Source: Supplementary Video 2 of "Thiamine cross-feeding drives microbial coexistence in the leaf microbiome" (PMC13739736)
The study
The authors survey microbes on wild Arabidopsis thaliana leaves across Europe and test how individual leaf microbes, including the basidiomycete yeast Dioszegia hungarica, interact with Albugo laibachii, an oomycete that can grow only on living plants and releases swimming zoospores.

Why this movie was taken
It puts the two organisms together without the plant, to look at their behaviour directly. Dioszegia strain EY from a fresh potato dextrose agar plate was streaked on a glass slide at high density; hatched A. laibachii zoospores in water were dropped on top, with tape raising the cover slip to leave swimming room. Single-panel transmitted-light microscopy (×40 or ×64 lens), no fluorescent marker; nothing in the frames labels which objects are yeast or zoospores. Stated interval 0.167 s between frames, sped up 10 times at 60 fps; the file repeats frames (about 480 distinct of 2880), so the true playback speed is unsure. No printed clock. Scale bar 5 µm. Video 1 is from the same experiment.

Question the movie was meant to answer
How do zoospores move in the presence of the yeast cells, and does their movement depend on how near the cells are?

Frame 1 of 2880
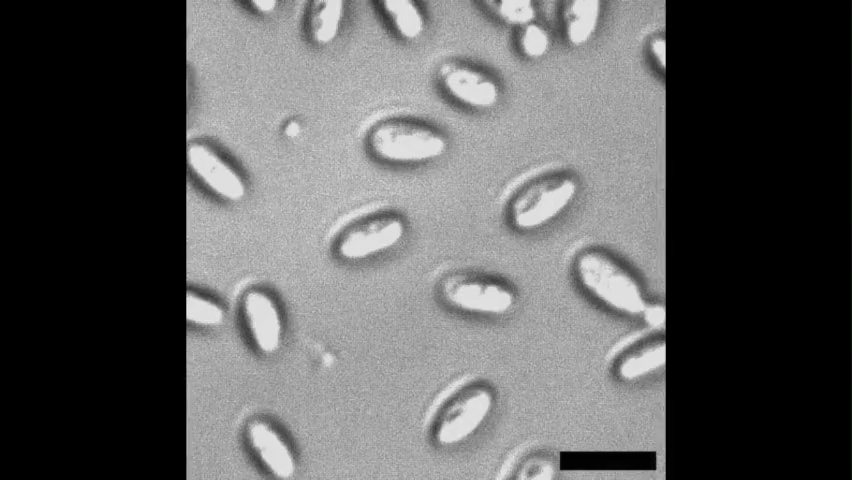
The system pairs two leaf microbes with no plant between them. *Dioszegia* is a walled, non-motile yeast that multiplies by budding. *Albugo* zoospores are wall-less swimmers; in oomycetes generally, two flagella drive them through water films until they settle, shed the flagella and encyst, and on a leaf *Albugo* then germinates and enters. With the host absent, the experiment asks whether yeast cells alone alter that swimming, by contact, by something they secrete, or simply as obstacles.

The oval cells, roughly 4 µm long, are the yeast: *Dioszegia* cells are ellipsoidal and bud at the pole (PMC10858432), and at least one here is joined by a narrow neck to a small daughter. A second near the top probably carries a bud. Their refractile cytoplasm, with darker inclusions that may be vacuoles, fits intact cells, though it doesn't prove viability. They lie spaced a few micrometres apart, leaving open water channels.

Two small bodies sit in those channels 2–4 µm from the nearest yeast. One is round, about 0.8 µm across; the other trails a faint tail and is about 1.5 µm long in all. Companion recordings described as one zoospore with one or three yeast cells show a single round body of this size, so the authors evidently take such bodies as zoospores. Yet a *Phytophthora* zoospore is about 9 by 5 µm with flagella 15–20 µm long (PMC9068220), so bacteria, debris or zoospore fragments remain possible. One still frame cannot separate swimming from Brownian jitter; no response can be judged yet.

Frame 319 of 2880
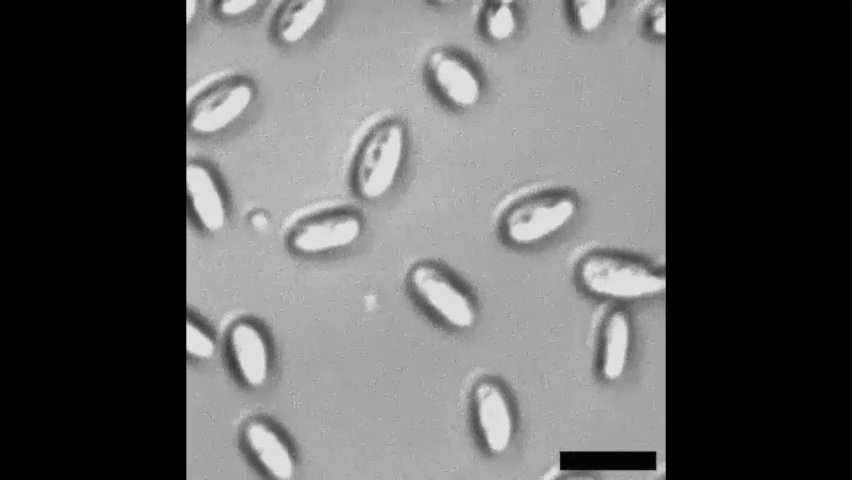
The yeast cells are suspended rather than stuck to the glass, and thermal motion is probably what moves them. Neighbours turn by up to tens of degrees and shift a micrometre or two in different directions, which argues against a shared current. Such wandering is about what Brownian motion gives 4 µm cells in water over roughly 9 s, if the repeated frames are discounted. One cell drifts up to the budding pair near the top and moves off again, so close approach doesn't make these yeasts clump. A slender yeast swings its tip up against the large budding mother at the right and is still there at the end.

The round body reaches the end of the leftmost yeast, stays beside it briefly, then separates and lies between that cell and its neighbour. Contact therefore brought no lasting attachment. Its roughly 5 µm net displacement is also plausible for passive diffusion at its size. The other body is a thin rod about 2 µm long that tumbles, looks straight at one moment and curved like a crescent at another, and fades and returns, probably changing depth; a bacterium or a fragment of a filament could look so. Neither shows clear directed swimming, attraction or avoidance, and because the yeasts wander too, a changing gap alone doesn't show a response.

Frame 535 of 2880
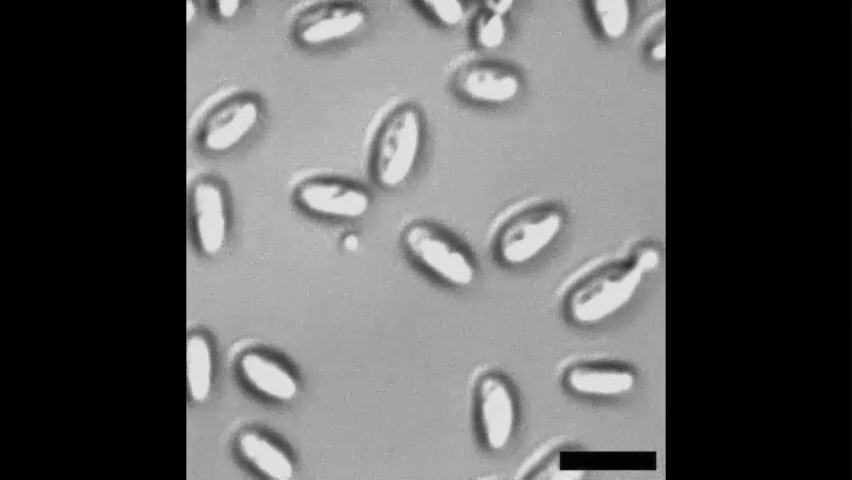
One small body works its way around a single yeast cell over about 6 s (allowing for repeated frames), yet it is probably still diffusing. It touches one end, drops away, meets that end again as the yeast turns, then lies under the opposite half, never more than about 2 µm away. Its steps vary from roughly 0.4 to 2.4 µm per second with no steady heading, in the Brownian range for a particle this size. Zoospores of other oomycetes swim at tens of micrometres per second or more, so if this is one, it isn't swimming normally. Lingering could hint at weak attraction, but one slow diffuser can linger by chance. The second body fades, returns with altered contrast and disappears, fitting drift in depth.

The yeasts also keep making and breaking contact. A slender cell swings nearly 90° away from the budding cell it touched, while mother and bud turn together, their neck intact.

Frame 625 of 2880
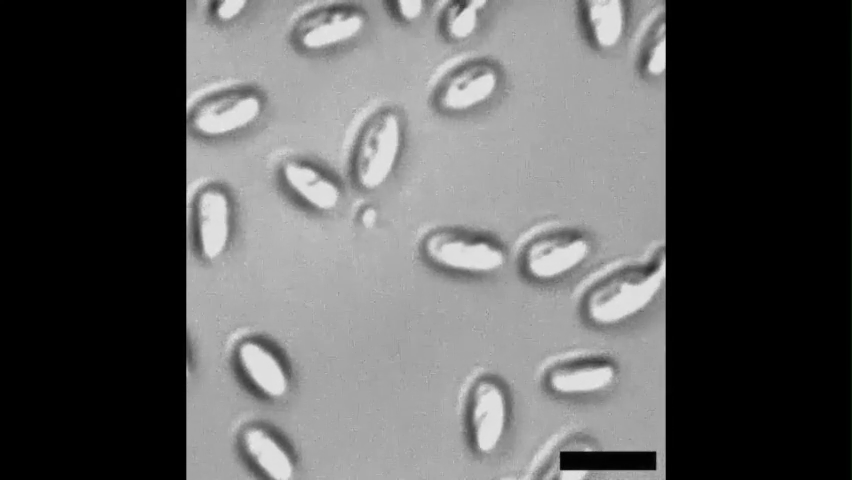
The small body is probably still diffusing, and its nearness to yeast now looks like chance encounter rather than pursuit. Over about 2.5 s (allowing for repeated frames) it moves from beneath the yeast it had circled to the lower tip of the upright neighbour, briefly meets or nearly meets that tip, and then separates. Its path doubles back, with steps of roughly 0.5–1.5 µm every 0.4 s. Those steps imply a diffusion coefficient near 0.5 µm²/s, about what thermal motion gives a particle under 1 µm across in water. They don't get consistently longer or shorter as the gap to a yeast changes, though six steps can't exclude a weak effect. A feebly motile bacterium or a damaged zoospore could also look like this.

The yeasts wander without a common heading: the two cells beside the body drift one way while the central cell and its neighbour drift the other, again arguing against flow. The budding mother and daughter move together, which suggests they are still attached, as the daughter leaves the field.

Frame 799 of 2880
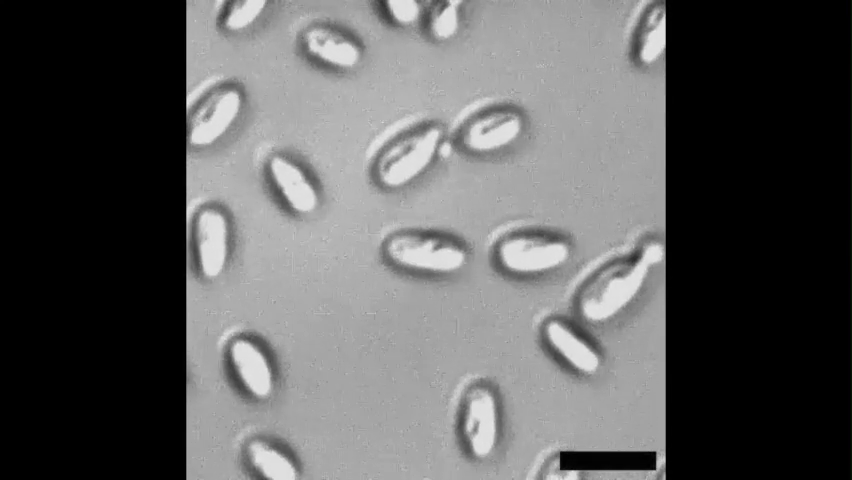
The small body now lingers where two yeasts nearly meet, and its movement shrinks there, possibly because the narrow gap hinders diffusion or because it sticks weakly. Over about 4.8 s, allowing for repeated frames, it passes from the upright yeast's lower tip along its flank to the far end. Three successive steps of about 1.5 µm per 0.8 s share a rough heading. After one moment out of sight, it reappears between the two tips and shifts only about 0.2 µm in the last step.

This weakens my earlier reading that nearness to yeast made no difference, although one slow step cannot establish binding or a chemical response. The run is still Brownian in scale, far slower than ordinary zoospore swimming, and the yeast drifts partly the same way.

The yeasts' own contacts remain loose: a row of three comes apart, while a slender cell reaches the budding mother and still pivots beside her. The daughter returns to view still joined at the neck.

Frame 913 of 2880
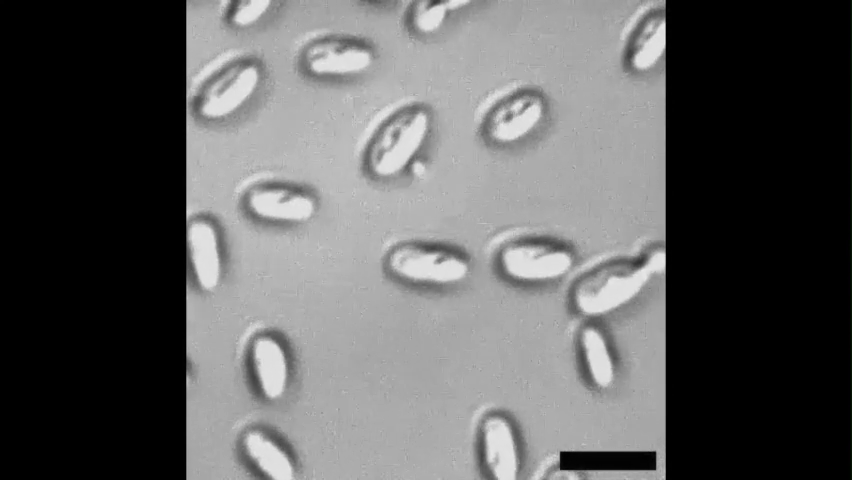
The small body leaves the gap between the two yeasts and keeps moving, so its brief stillness was probably chance or hindered diffusion rather than firm binding. Over about 3.2 s, allowing for repeated frames, the two yeasts part by nearly 2 µm. The body switches to the right-hand cell's tip, returns to its partner, then slides down that cell's flank while the cell drifts the other way, so it is not fixed to one spot on the wall.

Its steps grow again to roughly 0.5–1 µm per half second, with reversals, giving a diffusion coefficient near 0.3 µm²/s. That is somewhat below my earlier estimate, as drag beside a surface would predict, though six steps can't establish a difference. Weak, sliding adhesion remains possible.

Among the yeasts, the slender cell stays end-on to the budding mother while both rotate, perhaps through a soft, sticky coat, or simply by slow separation. Another yeast turns about 50° without touching anything, consistent with thermal rotation.

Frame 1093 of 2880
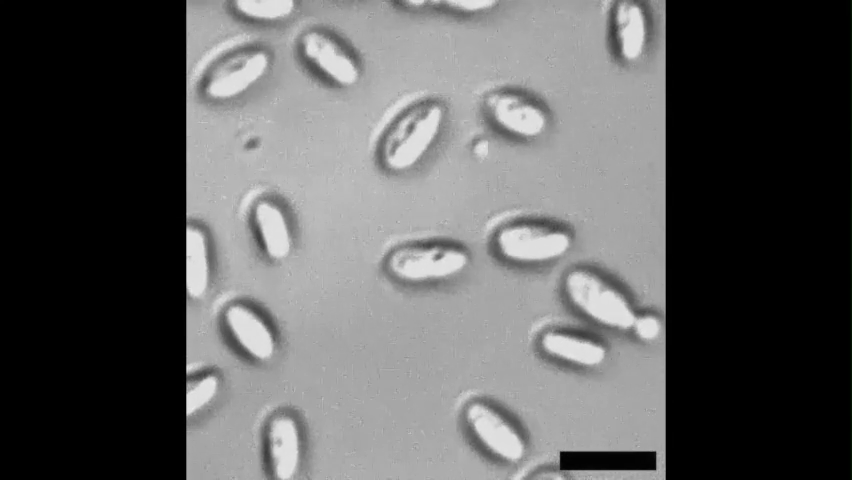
The small body leaves the yeast it was sliding along, crosses open water and comes close to the right-hand neighbour, so any adhesion to the first cell was at most weak. Over about 5 s, allowing for repeated frames, it separates within the first 2 s and then makes steps of about 1–2 µm per 0.8 s with turns and a reversal. These give a diffusion coefficient near 0.6 µm²/s, again Brownian in scale. Its arrival beside another yeast doesn't show attraction, because it doubles back on the way. A second, dark body comes into view near the upper-left yeasts and wanders similarly, probably after drifting from another depth.

The slender yeast detaches from the budding mother, returns close, then swings alongside her. That weakens my sticky-coat suggestion and favours slow, loose separation. The mother turns roughly 60° with her daughter still joined. A yeast on the left foreshortens until almost round, then lengthens again, so it is tilting in three dimensions, as a freely suspended cell would.

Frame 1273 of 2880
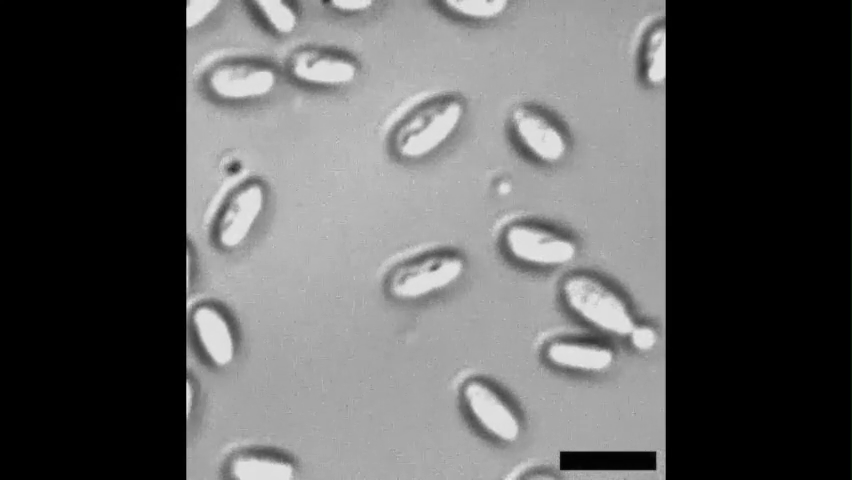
The small body is still probably diffusing, and approaching yeast neither traps nor repels it consistently. Over about 5 s, allowing for repeated frames, it brushes the upper right-hand yeast, crosses to its neighbour's tip and loiters nearby. It then jumps about 2 µm toward a third cell but comes no nearer than about 1.4 µm, and stays in open water. Its steps range from 0.4 to 2 µm per 0.8 s, a diffusion coefficient near 0.4 µm²/s, with both short and long steps occurring close to yeast. The dark body also diffuses, at about 0.5 µm²/s judged from its shortest steps, and ends beside a yeast tip on the left. That match gives no reason to think it is larger than the bright one.

Several left-hand yeasts drift outward together by up to 2 µm while most others do not, so weak local flow is possible alongside thermal motion. The upper-left pair meets end to end and stays close for about 3 s, and the slender cell remains beside the budding mother. These longer pairings leave weak stickiness open; slow diffusion could also explain them.

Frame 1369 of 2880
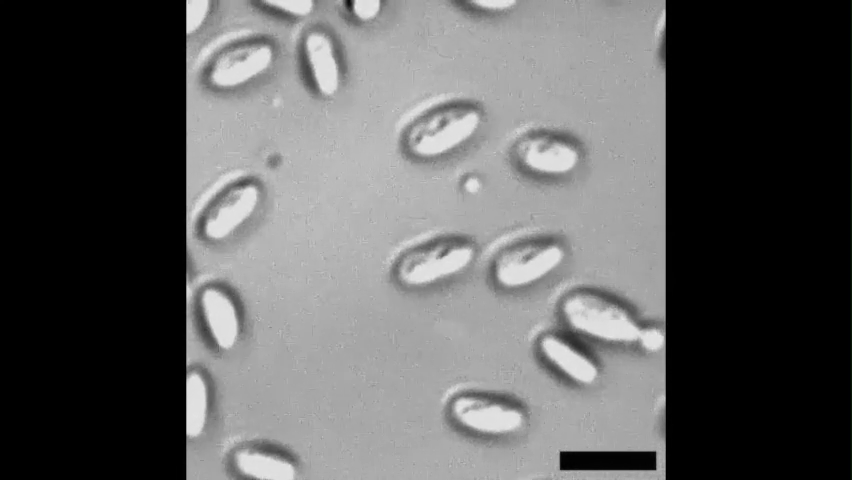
The small body still behaves as a diffusing particle, and this interval weakens the idea that its slow spells mean adhesion to yeast. Over about 2.7 s, allowing for repeated frames, it makes its longest steps (1.3–1.5 µm per 0.45 s) into and out of the space between the two upper yeasts. Its later steps are mostly shorter, in more open water. Its diffusion coefficient remains near 0.5 µm²/s. The dark body hovers round the left-hand yeast's tip: it moves off, touches again about 0.8 s in, then stays within roughly 1.5 µm, dimming and darkening as it probably changes depth. It keeps moving in Brownian-sized steps, so staying near isn't evidence of capture.

The upper-left end-to-end pair opens as one partner turns progressively through roughly 65°. That is large for thermal rotation in this time but possible; local shear may help. The slender yeast remains against the budding mother while turning about 30° and changing its orientation to her, so any bond is compliant or sliding. Weak adhesion is still possible for this pair. No cell or body shows a clear distance-dependent response.

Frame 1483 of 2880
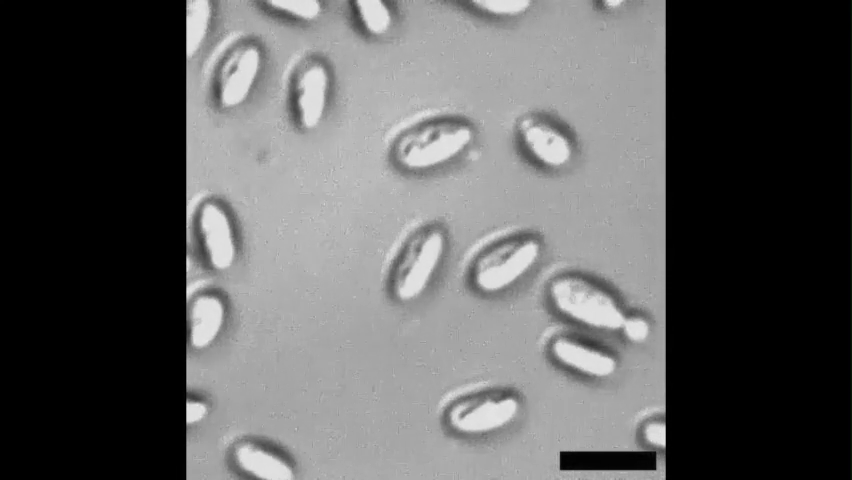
The small body approaches a yeast and may linger there, but its motion still fits diffusion. Over about 3.2 s, allowing for repeated frames, it takes three steps of 0.9–1.6 µm per 0.5 s, reaching the tip of the upper central yeast (roughly 0.7 µm²/s). It is then lost for about a second, and a fainter body, probably the same one, appears 0.7 µm away beside that cell. A change in depth or weak retention could explain this; the hidden path can't distinguish them. A third, paler body among the left-hand yeasts steps up to 2.4 µm before fading, as a smaller diffusing particle might, though feeble motility remains possible.

Thermal rotation now explains the yeasts' turning better than the local shear I suggested: neighbours turn in opposite senses, and the right-hand upper-left cell swings about 45° before partly reversing. The slender yeast slides about 1.5 µm along the budding mother toward her daughter, favouring a loose, mobile contact over a fixed bond.

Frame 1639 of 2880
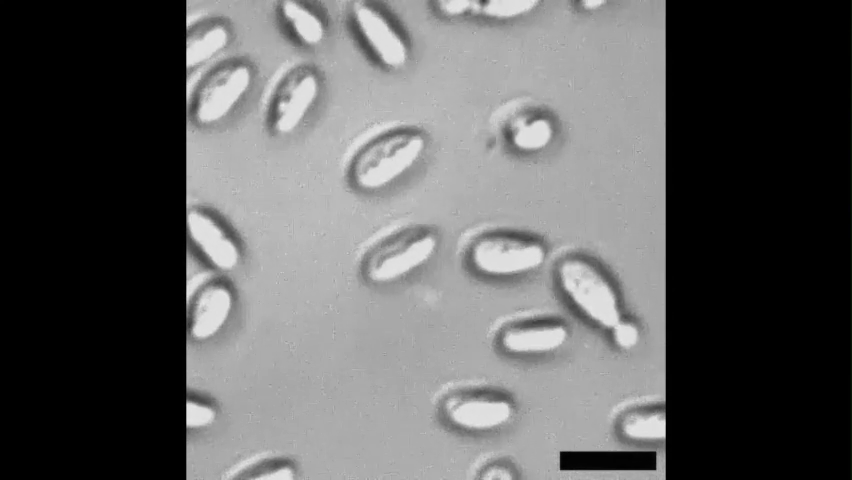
The clearest event is that the slender yeast parts from the budding mother, which argues against strong adhesion between them. It slides off her flank tip-last over roughly 3 s (allowing for repeated frames), leaving a clear water gap, while her daughter stays joined. Another yeast's tip nears the mother's opposite end and then draws slightly back. The upper right-hand yeast tilts nearly end-on. Several cells move about 1–2.5 µm the same way while the mother hardly shifts, so thermal motion with weak drift is plausible.

The small body lingers near the upper central yeast, is lost once, then probably makes two aligned steps of 1.6–1.9 µm per 0.7 s to the right-hand yeast and stays beside it. That could suggest attraction, but two aligned steps easily arise by chance.

It also turns from bright to dark on the way, probably with depth, so the dark body on the left need not be a different kind. That body's steps of 0.8–2 µm give a similar diffusion coefficient, near 0.6 µm²/s.

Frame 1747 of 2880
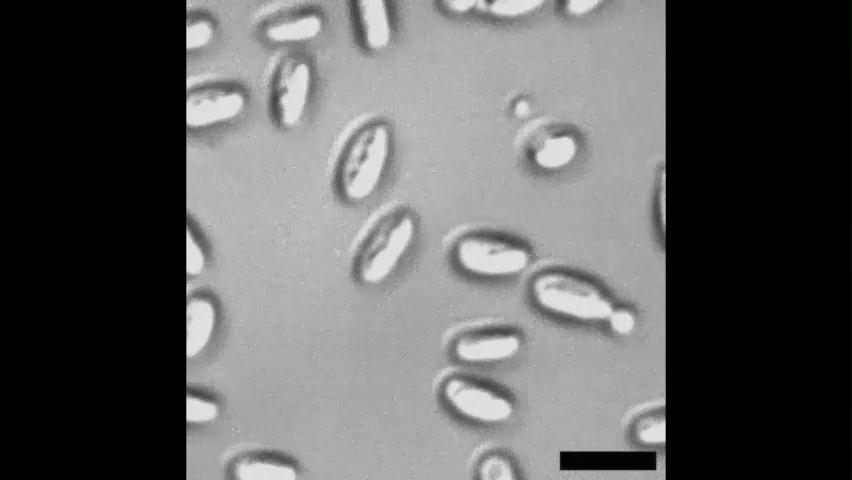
The small body stays near the upper right-hand yeast without settling on it, which diffusion alone could produce. Over about 3 s, allowing for repeated frames, it jumps roughly 2 µm along that cell's side, pauses, then moves back and forth in steps of 0.4–1.2 µm per 0.5 s, opening and narrowing the gap. Its diffusion coefficient is again near 0.6 µm²/s, so it would typically travel only 2–3 µm in this time anyway. That weakens my suggestion that its aligned approach meant attraction, though weak attraction isn't excluded. It also turns from dark to bright, supporting a change in depth rather than in kind.

The slender yeast moves about 2.4 µm clear of the budding mother and draws close to another yeast below it, where it remains at the end. The mother swings about 30°, her daughter still joined, while her other end stays close to a neighbour's tip as both drift the same way; a pliable contact or shared drift could explain this. The upper-left pair nearly touches as one partner turns, then parts within about half a second, so encounters still don't build clumps.

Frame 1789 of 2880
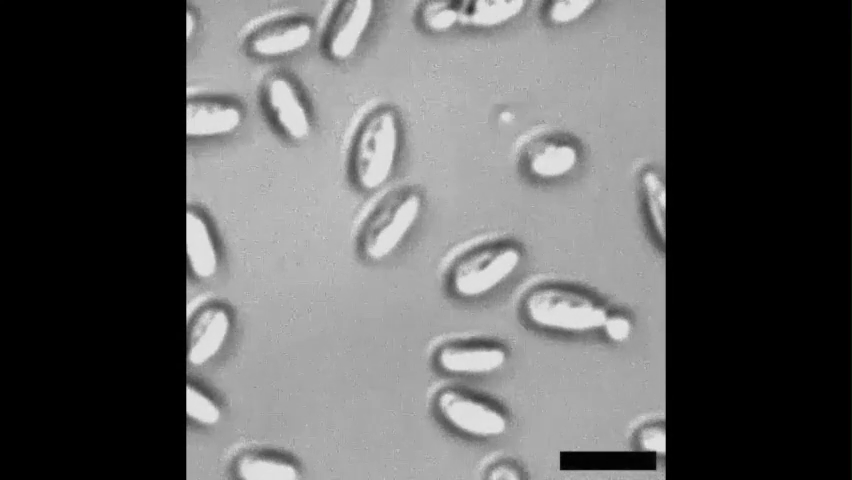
The small body moves away from the upper right-hand yeast and doesn't return within this roughly 1.2 s (allowing for repeated frames), so its long stay there involved no lasting attachment. Diffusion still explains its motion: it jumps about 1.2 µm away, hardly moves for 0.4 s, then takes turning steps of 0.5–1 µm. That gives a diffusion coefficient near 0.7 µm²/s, in line with earlier values. It moves off mainly in that first jump and then stalls, unlike a sustained escape from the yeast. It fades at the end, probably with depth.

The yeasts' contacts stay loose. The neighbour of the budding mother swings about 35°, its tip leaving her end, while she turns about half as far with her daughter joined. That supports a pliable or chance contact over a bond. At the upper left, two nearby cells turn 35–40° in opposite senses, as thermal rotation would. The central pair closes almost to touching, although many others drift the opposite way.

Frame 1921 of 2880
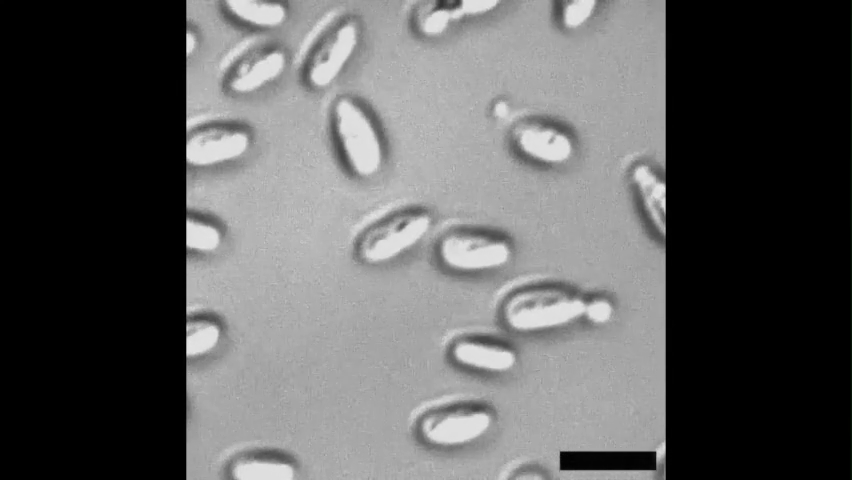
The small body returns to the upper right-hand yeast, leaves and comes back, so the absence I noted over 1.2 s was too short to mean it had left for good. Over about 3.7 s, allowing for repeated frames, it moves off further, turns back and meets that cell's tip in a step of about 1.4 µm. Its next step, about 1.8 µm in 0.6 s, takes it away again before it nears the tip once more. Similar steps toward and away from the yeast, with a diffusion coefficient near 0.65 µm²/s, fit repeated chance encounters. The yeast also tilts out of its end-on view and swings its tip toward the body, so the meeting isn't evidence of the body homing in. Weak attraction remains possible.

The slender yeast turns about 35° away from its lower neighbour, drifts back to the budding mother's flank, then begins to separate. At the upper left, one pair stays touching or nearly touching for about a second, then parts. Both fit brief, reversible contacts; the mother turns about 25° with her daughter still joined.

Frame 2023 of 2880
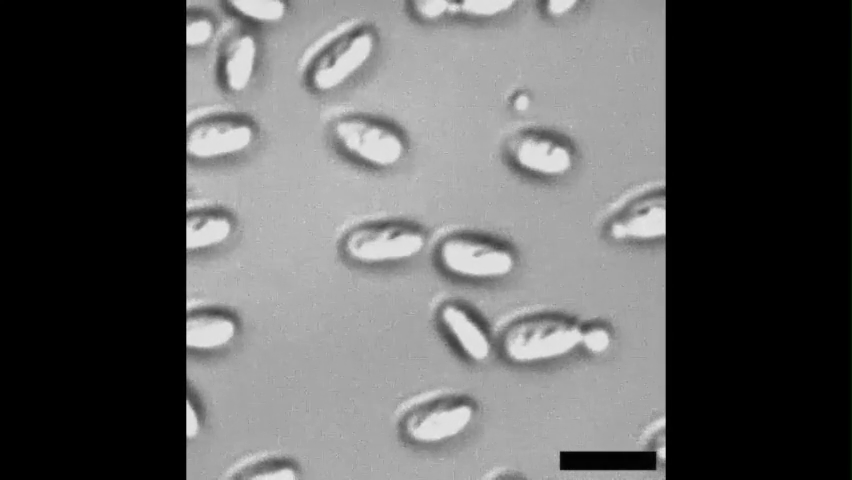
The small body's encounters with the upper right-hand yeast remain brief and reversible, which thermal diffusion is enough to explain. Over about 2.8 s (allowing for repeated frames) it meets that cell's tip, leaves in one step of roughly 1.7 µm per 0.5 s, then hovers beyond the flank in turning steps of 0.4–1.2 µm. Its diffusion coefficient is again near 0.6 µm²/s. The jump after contact could suggest repulsion, but the body stops retreating and drifts partly back, unlike a sustained escape.

The slender yeast meets the budding mother's flank again, then turns about 50° within 1.5 s as the two slide past each other. It separates, then meets her blunt end for about half a second before a gap reopens. Re-contact at a different site favours chance collision over one lasting bond. The right-hand edge cell swings roughly 80°, large for thermal rotation, so local flow may help. However, other yeasts turn in opposite senses, arguing against uniform shear.

